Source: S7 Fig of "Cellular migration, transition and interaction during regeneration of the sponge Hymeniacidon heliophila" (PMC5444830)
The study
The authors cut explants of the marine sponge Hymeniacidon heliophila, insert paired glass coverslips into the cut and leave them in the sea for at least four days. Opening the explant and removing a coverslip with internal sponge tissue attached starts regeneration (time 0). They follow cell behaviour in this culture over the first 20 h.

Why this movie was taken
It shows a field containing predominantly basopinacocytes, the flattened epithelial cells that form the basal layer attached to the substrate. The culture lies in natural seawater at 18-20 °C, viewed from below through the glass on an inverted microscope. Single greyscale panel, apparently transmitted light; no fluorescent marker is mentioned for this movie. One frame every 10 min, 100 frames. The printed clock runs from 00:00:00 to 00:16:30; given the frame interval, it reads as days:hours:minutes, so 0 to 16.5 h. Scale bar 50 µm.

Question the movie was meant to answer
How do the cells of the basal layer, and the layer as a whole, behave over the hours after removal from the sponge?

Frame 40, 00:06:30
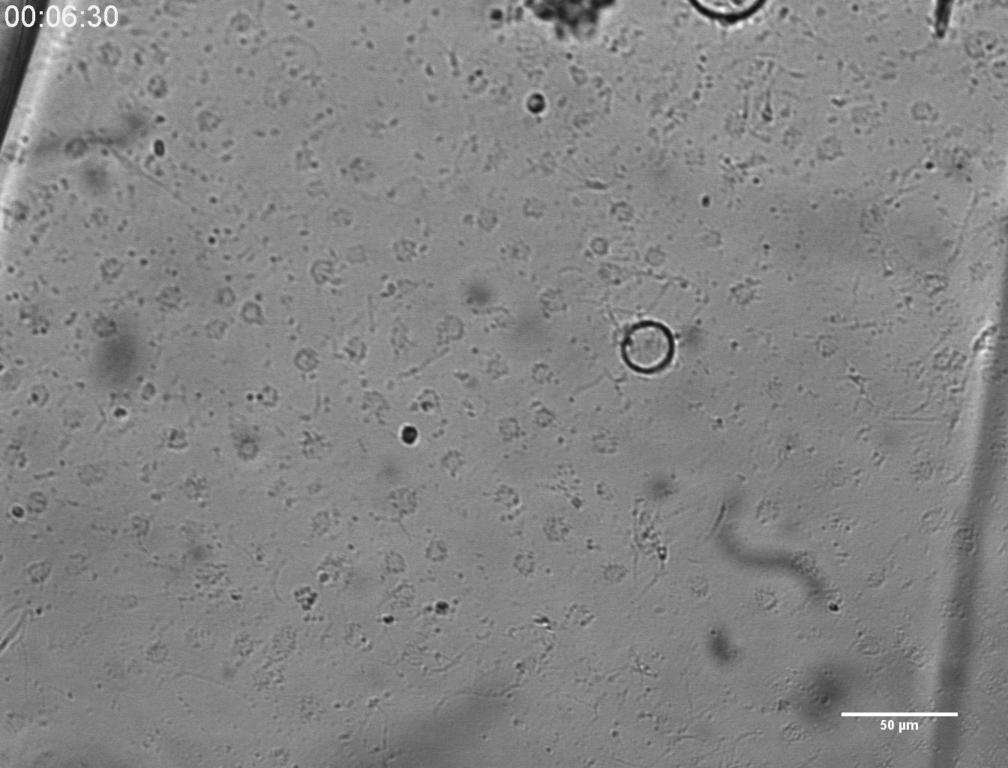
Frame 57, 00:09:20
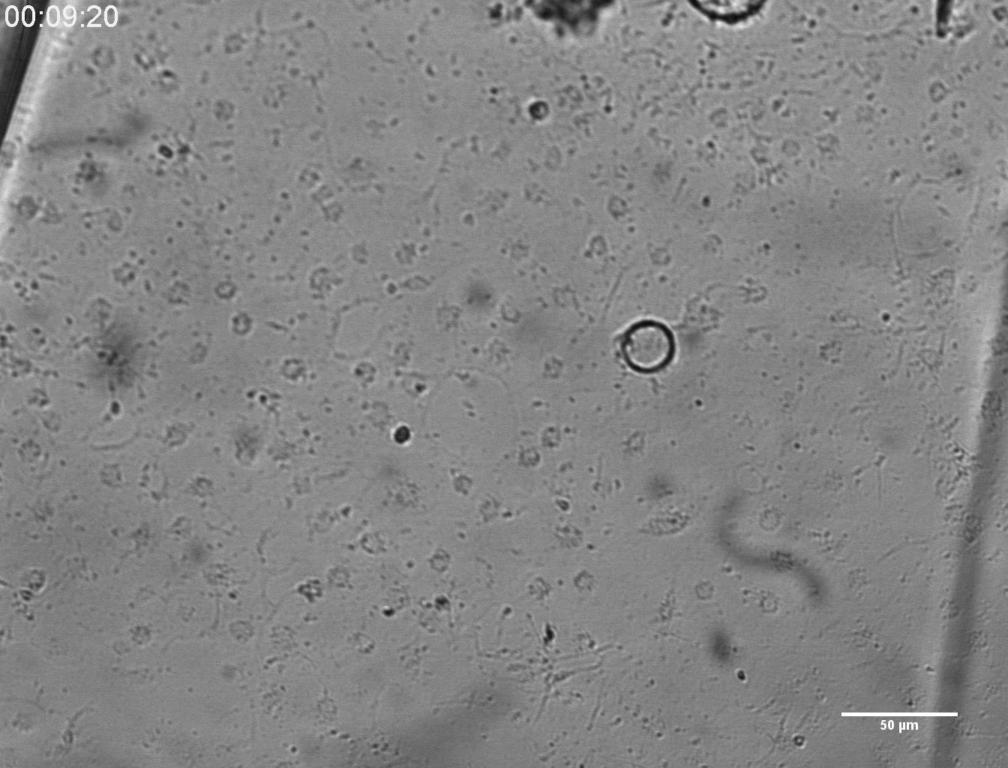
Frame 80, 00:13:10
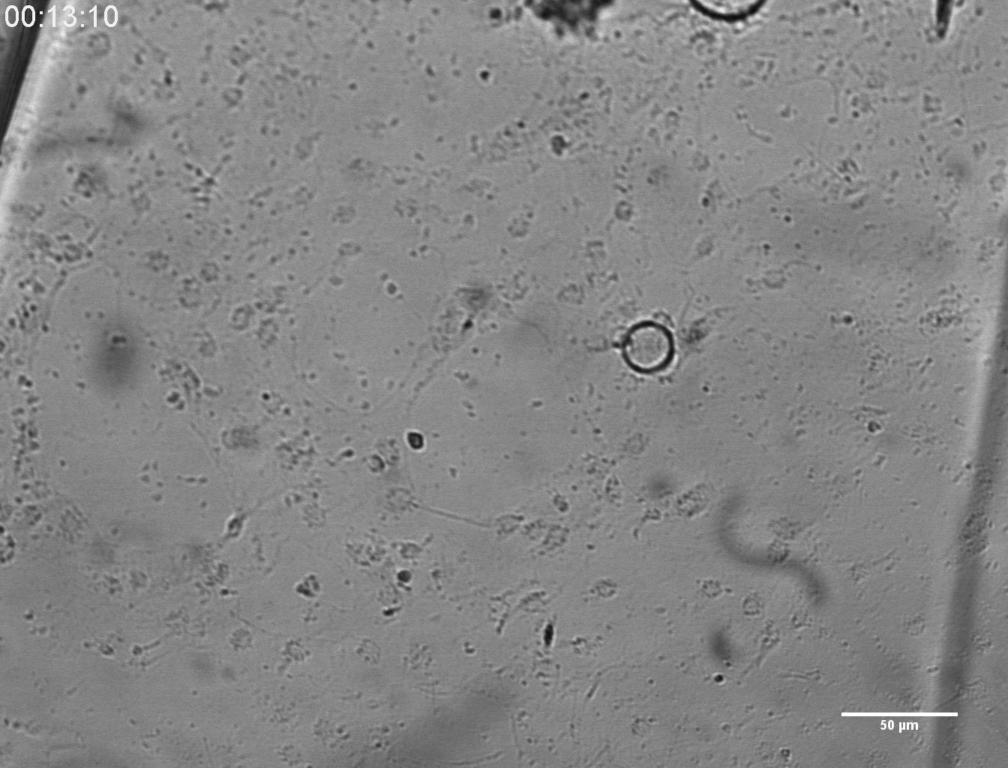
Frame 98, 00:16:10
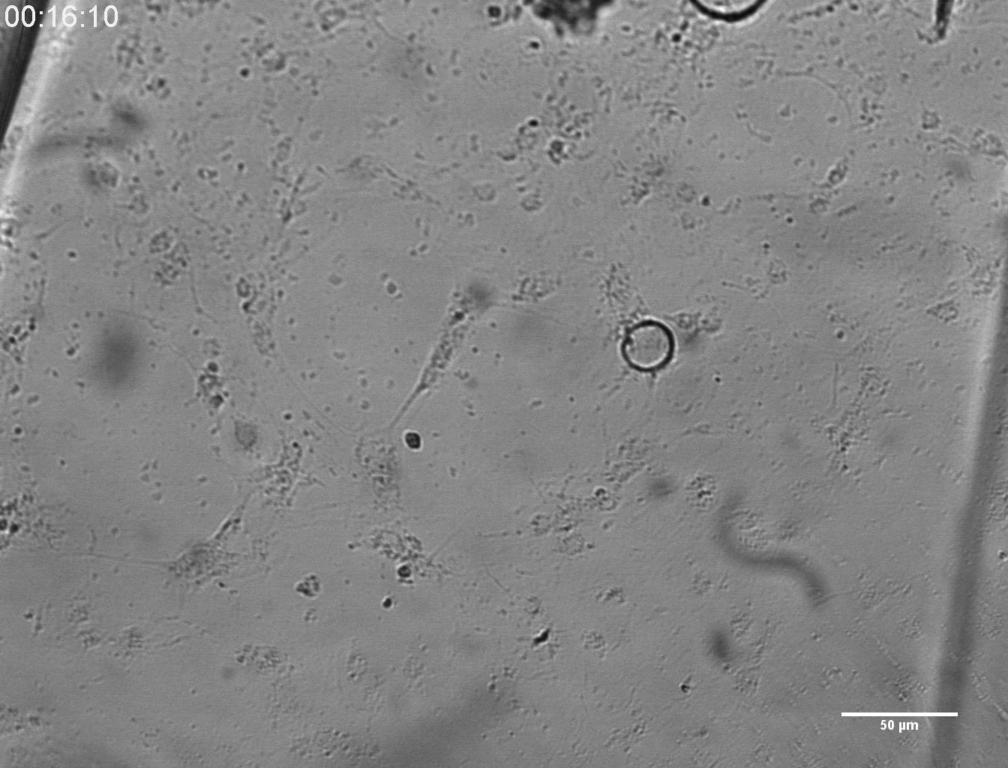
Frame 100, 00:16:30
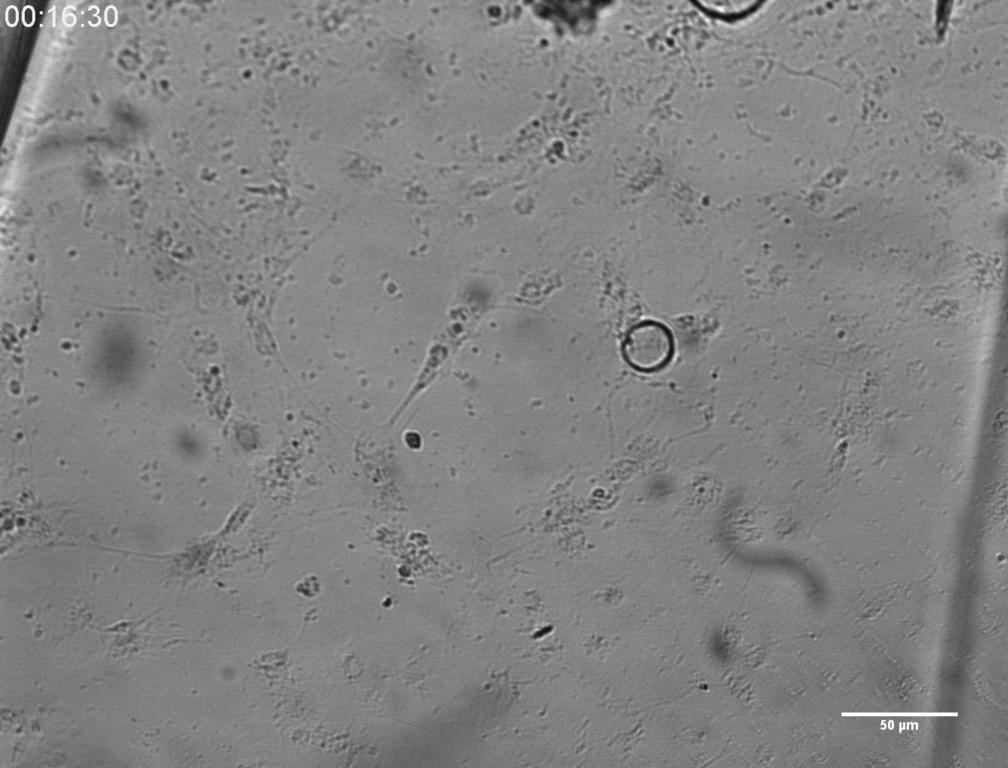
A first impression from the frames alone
Condensing basal cells collect at pre-existing bodies, as if these pin the retracting layer. Seen: several late granular nodes lie on or taper toward bodies present since the first frames. The cord beside the bead ends at a blurred dark body. A node in the left close-up narrows toward a persistent blurred, rosette-sized body from about frame 85. Clumps gather at the sphere and its dark neighbour, and around the rounded body above the sphere. The blurred body at the cord end shifted slightly in the first four hours, so it is probably not dirt on the outer glass. Inference: foreign bodies, spicule fragments or thicker cells may act as mechanical anchors that decide where the sheet condenses. The notes explain cords by tension but not why nodes sit where they do. An alternative is that cells carried the bodies into nodes that formed for other reasons.

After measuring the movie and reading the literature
Cell clumps show no clear gathering at debris
When this sponge cell layer breaks into clumps, some clumps end beside dark bodies, but in this one movie six of the bodies stayed still when the specimen shifted, so they are probably not in the cell layer, and the bodies that do belong to the specimen gained cells no more than chance predicts.

Contact and force could not be tested: the movie has no focus stacks. What can be tested is whether nodes form at the bodies more than expected, and whether the bodies belong to the specimen.

Over 16.5 h the flat basal layer of this sponge culture opens gaps and its granular cells collect into nodes and cords. The overlaps noticed by the first reader are there: a cord ends at body A, a node narrows to D, and clumps touch the clear sphere and its neighbour B.

The bodies, however, are of different kinds. When the field slides sideways at the start, the sphere moves 3.9-4.9 px; A, D and the large left body H move with it. Six bodies (B, E, F, G, the oval and the worm-like smear) barely move. Later jitter, an independent test, agrees for all six, though less firmly for E. They are probably outside the cell layer, in the optics or on other glass; which one is untested. One body (R) gave conflicting results, and the in-focus bead also broke step early, so the sorting is not perfect. Of the bodies the reader named, A, D and the sphere are in the specimen, B probably is not, and the rounded body above the sphere moves and is probably a cell.

Among seven specimen bodies only one, A, gains granularity strongly; their mean late and change percentiles are 0.51 and 0.50. H lies 76 px from a node, and the paper's Fig 11E outlines a gap around it. Image-fixed bodies gain at least as much.

Several results go the other way. Specimen bodies are close to nodes on the mean distance (P=0.036), though not the median (0.134). The sphere's surroundings rise from percentile 0.84 to 0.99. The image-fixed gain (P=0.029, five bodies) shows how easily a few bodies give a small P value here, since pinning there is unlikely. Three true anchors among seven would be detected only 57% of the time.

A is the best remaining case: it hops about 10 µm between frames 16 and 17, then stays within about 1 px while a cord condenses beside it. A body stuck elsewhere would look the same.

No other movie showed the effect; only S8 was measured, with one of four discs among clumps, already so early. The source paper reports gaps and clustering here, a cluster centred on a spicule tip (Fig 6) and cells along fibres (Fig 9D), but I found no pinning claim. In this movie general pinning is not supported; occasional anchoring remains open.

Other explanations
1. General pinning by bodies (about 5%). For: distance P=0.036. Against: 1 of 7 specimen bodies gains strongly; no enrichment; H in a gap.
2. Occasional anchoring at A and/or the sphere (about 15%). For: A stays within about 1 px while the cord condenses beside it; the sphere ring rises. Against: A is out of focus and contact is unseen; a body stuck elsewhere would also stay still; the sphere ring is high from the start and includes its halo.
3. Cells carried the bodies into nodes (about 3% as a general account). For: I moved as its clump formed and is probably a cell. Against: A hopped at frames 16-17, long before the cord; D ends 1.7 px from its start; H's movement did not end at a node.
4. Cells already thicker at the bodies (about 2%). For: TL2 (0.99) and D (0.86) granular by frames 5-15. Against: A was 0.56 and H 0.32.

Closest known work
Nearest, opened: PMC5444830, the source paper. Same: this field, its gaps and clustering, a cluster centred on a spicule tip, cells along fibres. Different: no node-to-body test. What is left as new is only a negative check in one movie. PMC13582140 (opened at search words): later H. heliophila microexplants with migration to the nearest cluster and spicules anchored by collagen in the outer layer; no retraction onto debris in the passages seen. Not opened, abstracts only: PMC8222397 (dewetting films around pillars), PMC6470283 (cell sheets contracting onto pins), PMC6820919 (sponge focal-adhesion proteins).

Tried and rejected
Centroid tracking of faint bodies failed (r2, W faint, lf). Registration failed for body I and TR. B first looked ambiguous because its patch included the sphere edge; excluding the edge gave image-fixed in both tests. My first image-fixed set mixed in weakly classified spots and was replaced by a strict set, which moved its result from P=0.27 to P=0.029 for change. S2, S3, S5 and S10 were viewed but not quantified.

